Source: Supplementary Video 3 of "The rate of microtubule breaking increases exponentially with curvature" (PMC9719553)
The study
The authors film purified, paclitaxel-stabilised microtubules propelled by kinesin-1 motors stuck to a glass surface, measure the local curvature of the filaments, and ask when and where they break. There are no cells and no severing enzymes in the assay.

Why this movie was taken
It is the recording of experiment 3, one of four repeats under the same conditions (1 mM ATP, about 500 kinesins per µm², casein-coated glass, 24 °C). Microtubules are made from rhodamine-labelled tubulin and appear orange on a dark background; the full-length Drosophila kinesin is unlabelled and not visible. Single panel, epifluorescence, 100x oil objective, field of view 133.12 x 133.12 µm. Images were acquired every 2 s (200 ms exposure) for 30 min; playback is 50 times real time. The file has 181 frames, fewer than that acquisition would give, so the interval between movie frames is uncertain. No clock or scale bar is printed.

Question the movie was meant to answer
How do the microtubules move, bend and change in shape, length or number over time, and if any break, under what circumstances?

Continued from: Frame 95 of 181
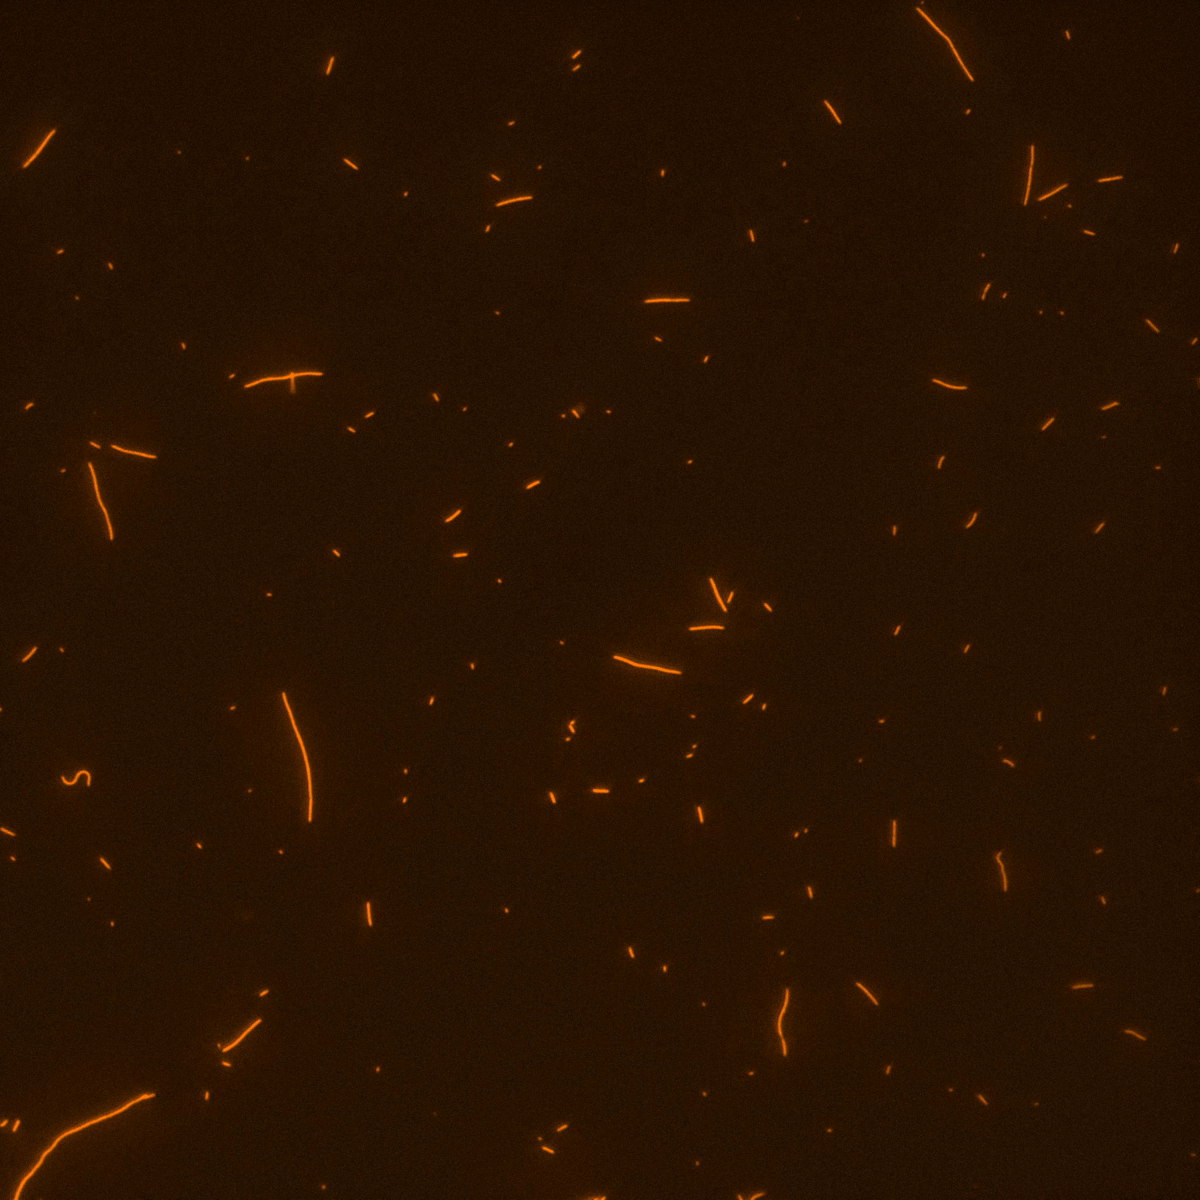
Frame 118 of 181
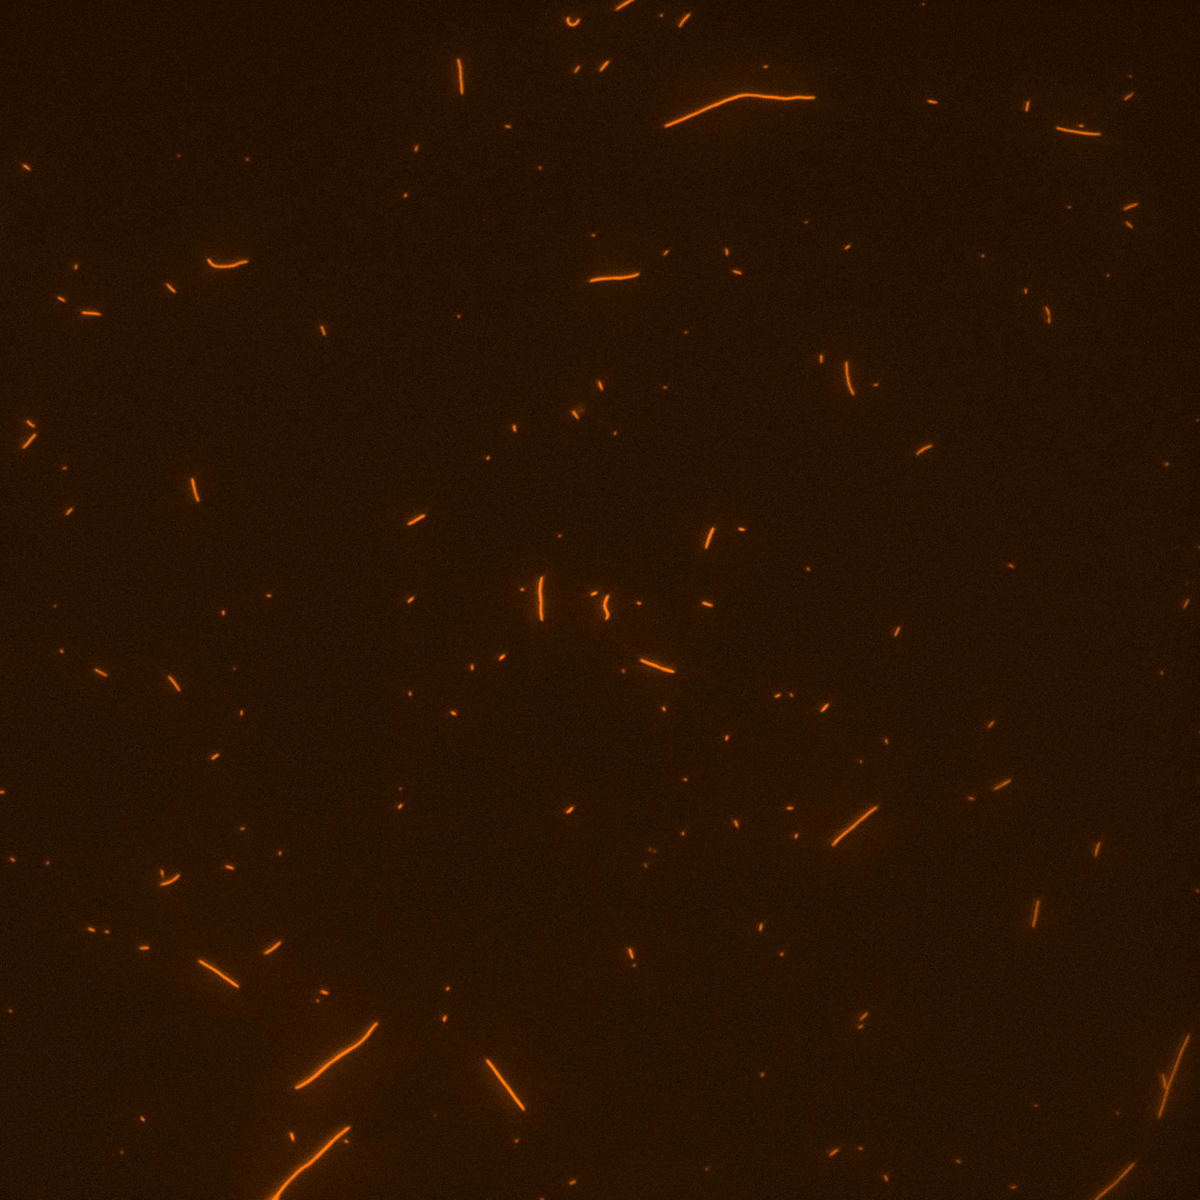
The kinesins keep driving long microtubules through bends and crossings at undiminished speed. The 14.5 µm filament glides under a short crossing one and stays about 14.5 µm. Another, of about 16.5 µm, veers roughly 35° without measurable shortening, then leaves the field. One now bent gently near its middle is still about 17 µm after some 30 µm of travel, near 8 µm per movie frame.

The S-shaped filament opens intact: it becomes a C, then two frames after the S it is straight at about 5.1 µm and glides off, leaving nothing behind. A filament of about 7 µm fares worse. Near the field edge its leading tip hooks and its body folds into a W; one frame later it glides away at about 6.7 µm, and a piece of about 0.7 µm is left stuck where the hooked tip was. That fits another pinned tip snapping off. This filament later meets another in a broken-looking V, but the two had approached separately.

Across the whole field, fragmentation now looks more than occasional. Averaged over about 15 frames, filaments of at least 5 µm have fallen from about 21 per frame at the start to about 10, while pieces under 1 µm have risen from about 58 to 106. Exchange with the surrounding glass adds scatter, but would not by itself produce such a steady shift.

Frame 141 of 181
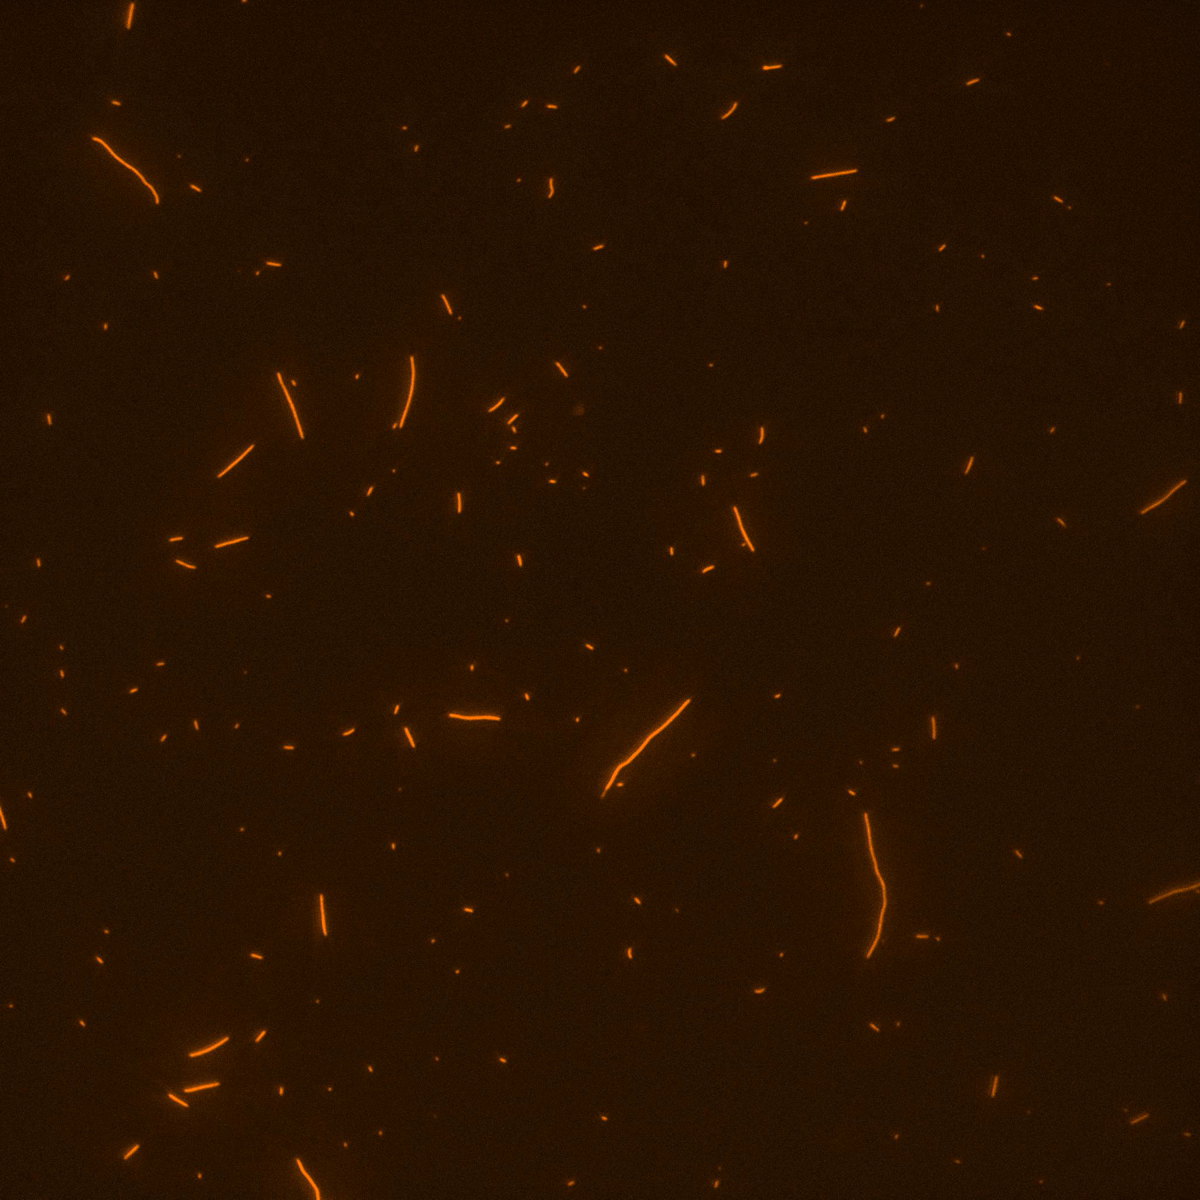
The kinesins again steer long microtubules through repeated sharp turns; one comes through whole and another loses its tip. The 17 µm filament hooks its leading tip, turns back across the field and later curves at both ends. It measures 16.8-17.2 µm throughout roughly 150 µm of travel, then leaves with only its tail in view, so repeated bending has not eroded it measurably.

A newcomer of similar length, 17.0-17.5 µm, suffers a harsher bend. Its leading part turns through about 90°, at a radius near 0.8 µm, and one frame later the lattice there ripples, suggesting compression. From that frame on it measures 16.2-16.3 µm, and a short piece of roughly 0.6-1 µm, absent one frame earlier, lies beside the rippled stretch and stays after the filament has glided on. A caught tip has very probably snapped off. The rest now glides gently curved at about 8 µm per movie frame, so any stall was brief.

Near the field edge, a wavy filament of 11.4 µm keeps its length until it leaves. The 10 µm one now nearby had glided in from outside the field, so it is not visibly a remnant of a longer buckled filament.

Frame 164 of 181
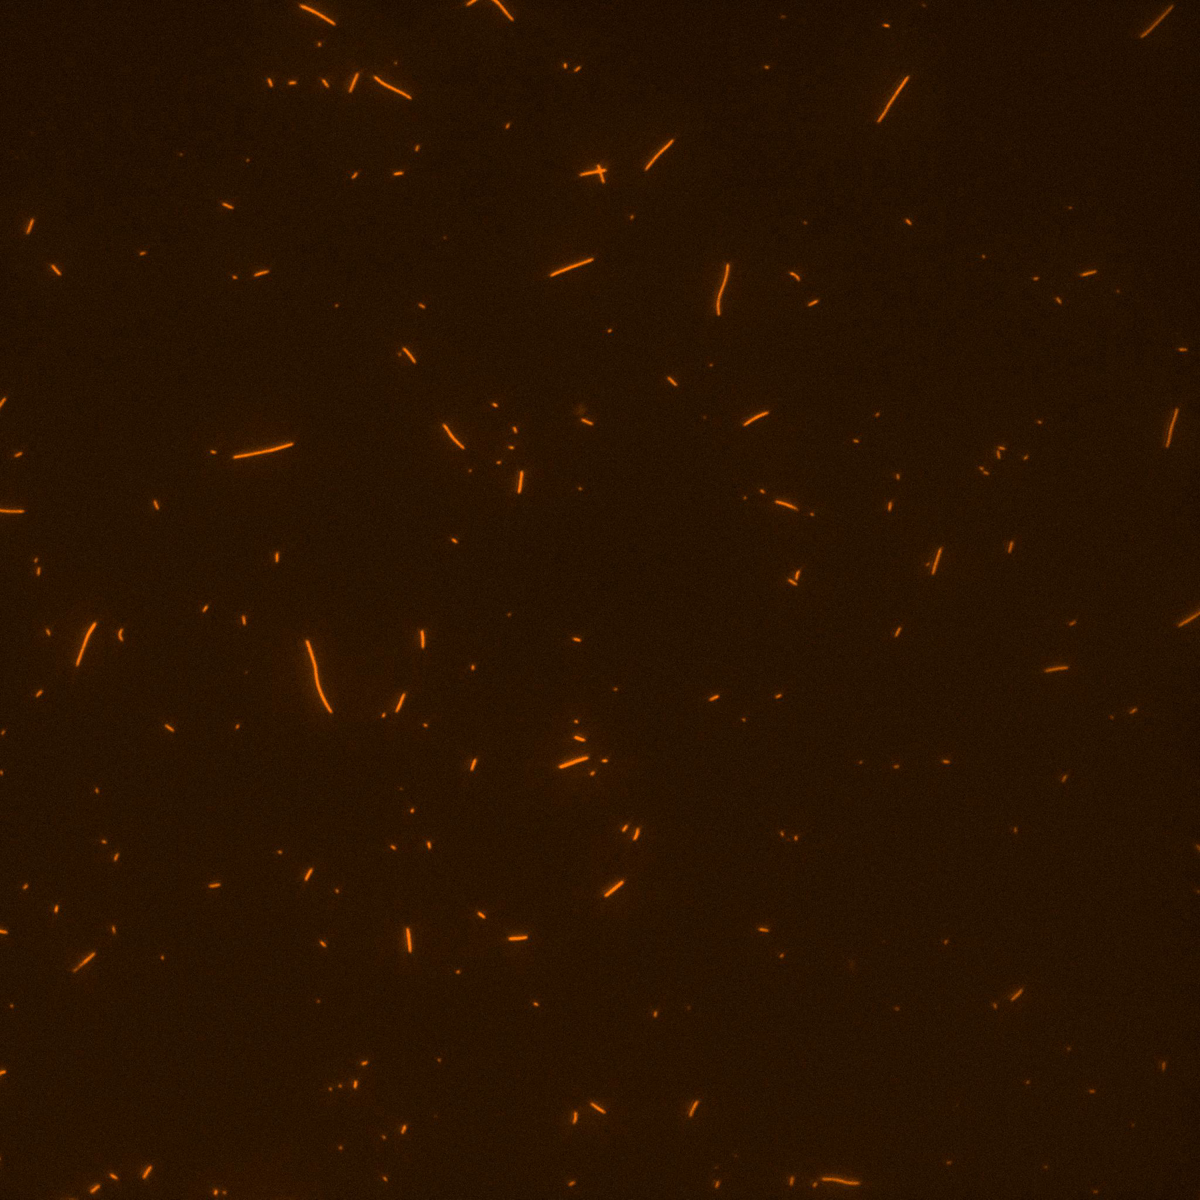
The kinesins bring the newcomer through more sharp turns without further loss. It hooks its leading tip, reverses across the lower field, makes a wide U-turn and heads out over the field edge. Its tail hook on the way out is only the trailing lattice rounding a corner the tip had already taken. It measures 16.3-16.6 µm at each sighting, over roughly 120 µm of path at 8 µm per movie frame, so after its tip broke off, bending around corners alone costs it nothing measurable.

The 10 µm filament near the field edge also stays at about 10.2 µm, turns and leaves; the small tangle seen there belongs to a shorter one. A broken-looking arc of 8, 4 and 4 µm pieces is probably another chance alignment, since the 8 µm one had glided in separately at that length.

The longest filament wholly in view is now only about 8.5 µm, against 17 µm before, and it too kept its length while gliding about 32 µm. Departures explain the loss of those particular long filaments, but the field as a whole keeps shifting: pieces under 1 µm now average about 134 per frame, against 58 at the start. Breakage outside the field or between recorded frames can feed this.

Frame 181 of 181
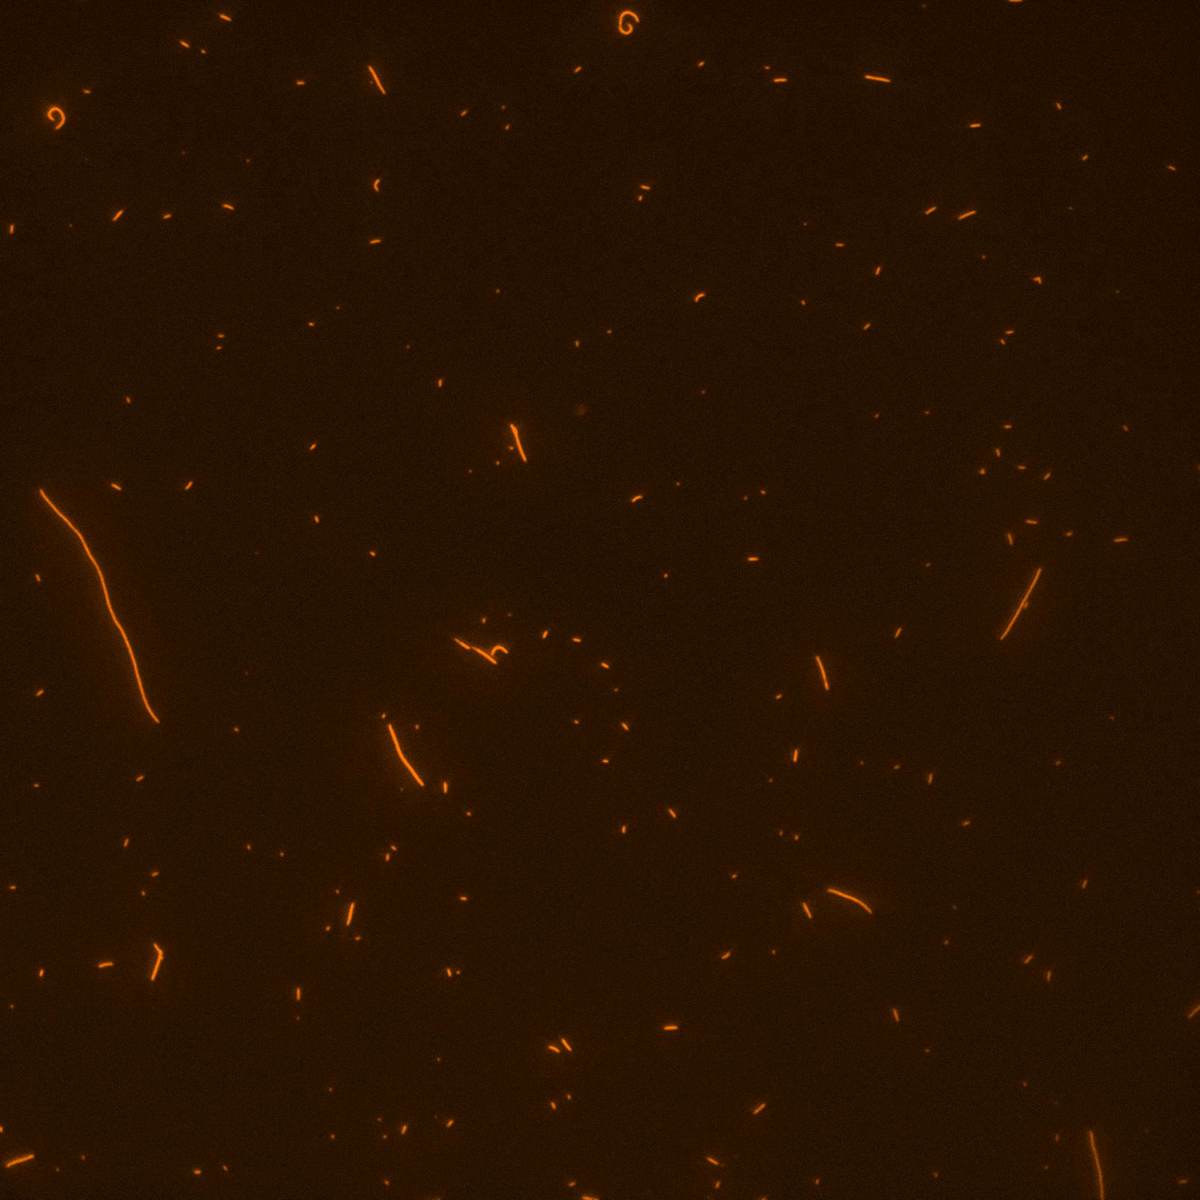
The kinesins carry a microtubule of about 29 µm into the field, the longest measured here. It arrives as one piece at 8 µm per movie frame, with only gentle waves, so it was not joined up in view. Some long filaments therefore still survive, but the population has clearly shifted. Filaments of at least 5 µm average about 9 per frame in the last minutes, against 21 at the start; pieces under 1 µm average about 135 against 58; and specks that never move have risen from about 19 to 84.

The 8.6 µm filament keeps its length within error over most of another 90 µm. A 7.5 µm one also keeps its length over about 60 µm.

Two tight spirals of roughly 1 µm radius show that strong bending persists. Filaments of about 6 and 4.6 µm, gliding beside those sites in the preceding frames, have wound up there, probably around pinned tips. Near a separate hook, two pieces of about 2 and 3 µm now take the place of one 5 µm filament. That filament already had a dim spot about 2 µm from its tail, which has become a faint gap, so it is probably parting at a weak site, though two filaments gliding in tandem are possible.

Across the movie, most traceable bends recover. The clearest losses come where a leading tip catches on the glass and the motors buckle or wind the lattice behind it.

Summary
Surface-bound kinesin-1 hydrolyses ATP and drives paclitaxel-stabilised microtubules minus end first. If the 181 frames span 30 minutes, they glide at about 0.8 µm/s throughout, so motor activity does not run down. When a leading tip is deflected, the motors behind drive the rest round the same corner, and each stretch usually straightens on leaving. When a tip catches on the glass, the motors buckle or wind the lattice behind it, and the filament sometimes leaves shorter. The longest filament (25 µm) loses its tip at a hairpin (frame 9, about 1.3 minutes), then breaks into 4 and 18 µm pieces at a compressed turn (between frames 12 and 13, about 2 minutes). Smaller tip losses, of about 0.5-1 µm, very probably follow at frames 59, 73, 117 and 139, the second when a spiral comes free. Meanwhile the population shortens steadily: filaments of at least 5 µm fall from about 21 to 9 per frame, pieces under 1 µm rise from 58 to 135, and immobile specks rise from about 19 to 84.

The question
The movie answers much of it. It shows steady gliding, mostly reversible bending (frames 5, 12, 46, 83-85, 95-97), and a growing number of ever shorter pieces. A repeat of the experiment shifts the same way, more mildly, so this is not chance turnover in one field, though landing, detachment and end loss can contribute. The best-traced losses share a pattern: the leading tip is held, the lattice behind ripples, hooks or coils, and in most of them a short stuck piece remains at the pin. Equally tight bends without a caught tip usually survive, and so does at least one coil (frames 54-57), so high curvature raises the risk without ensuring breakage. In other buckling assays too, kinesin-driven breaks tend to fall at high curvature (PMC13159159). Each break here falls between recorded frames; pinning is inferred from immobility and the piece left behind, since the motors are unseen.

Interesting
First, total visible contour falls from about 360 to 200 µm per frame. Fragmentation alone conserves length, so detachment or loss of subunits from ends, reported as molecular wear in other gliding assays (PMC5175155), probably contributes. Confidence is high for the fall and low for the cause; many fields and a no-ATP control would test it.

Second, stuck tips may feed on themselves: each snapped tip leaves a fixed piece, and the number of fixed pieces grows about fourfold. Whether those pieces catch later filaments is a guess; one filament buckled beside two specks and escaped intact (frames 24-26). Mapping pinning sites against earlier specks, with labelled motors, would test it.

Third, stalled or turning filaments ripple in short waves rather than one broad arc (frames 13, 57, 139). Motors probably hold the lattice at many points, concentrating compression near the caught tip. Confidence is moderate; wavelength should shorten as motor density rises, and breakage could be compared at matched curvature.

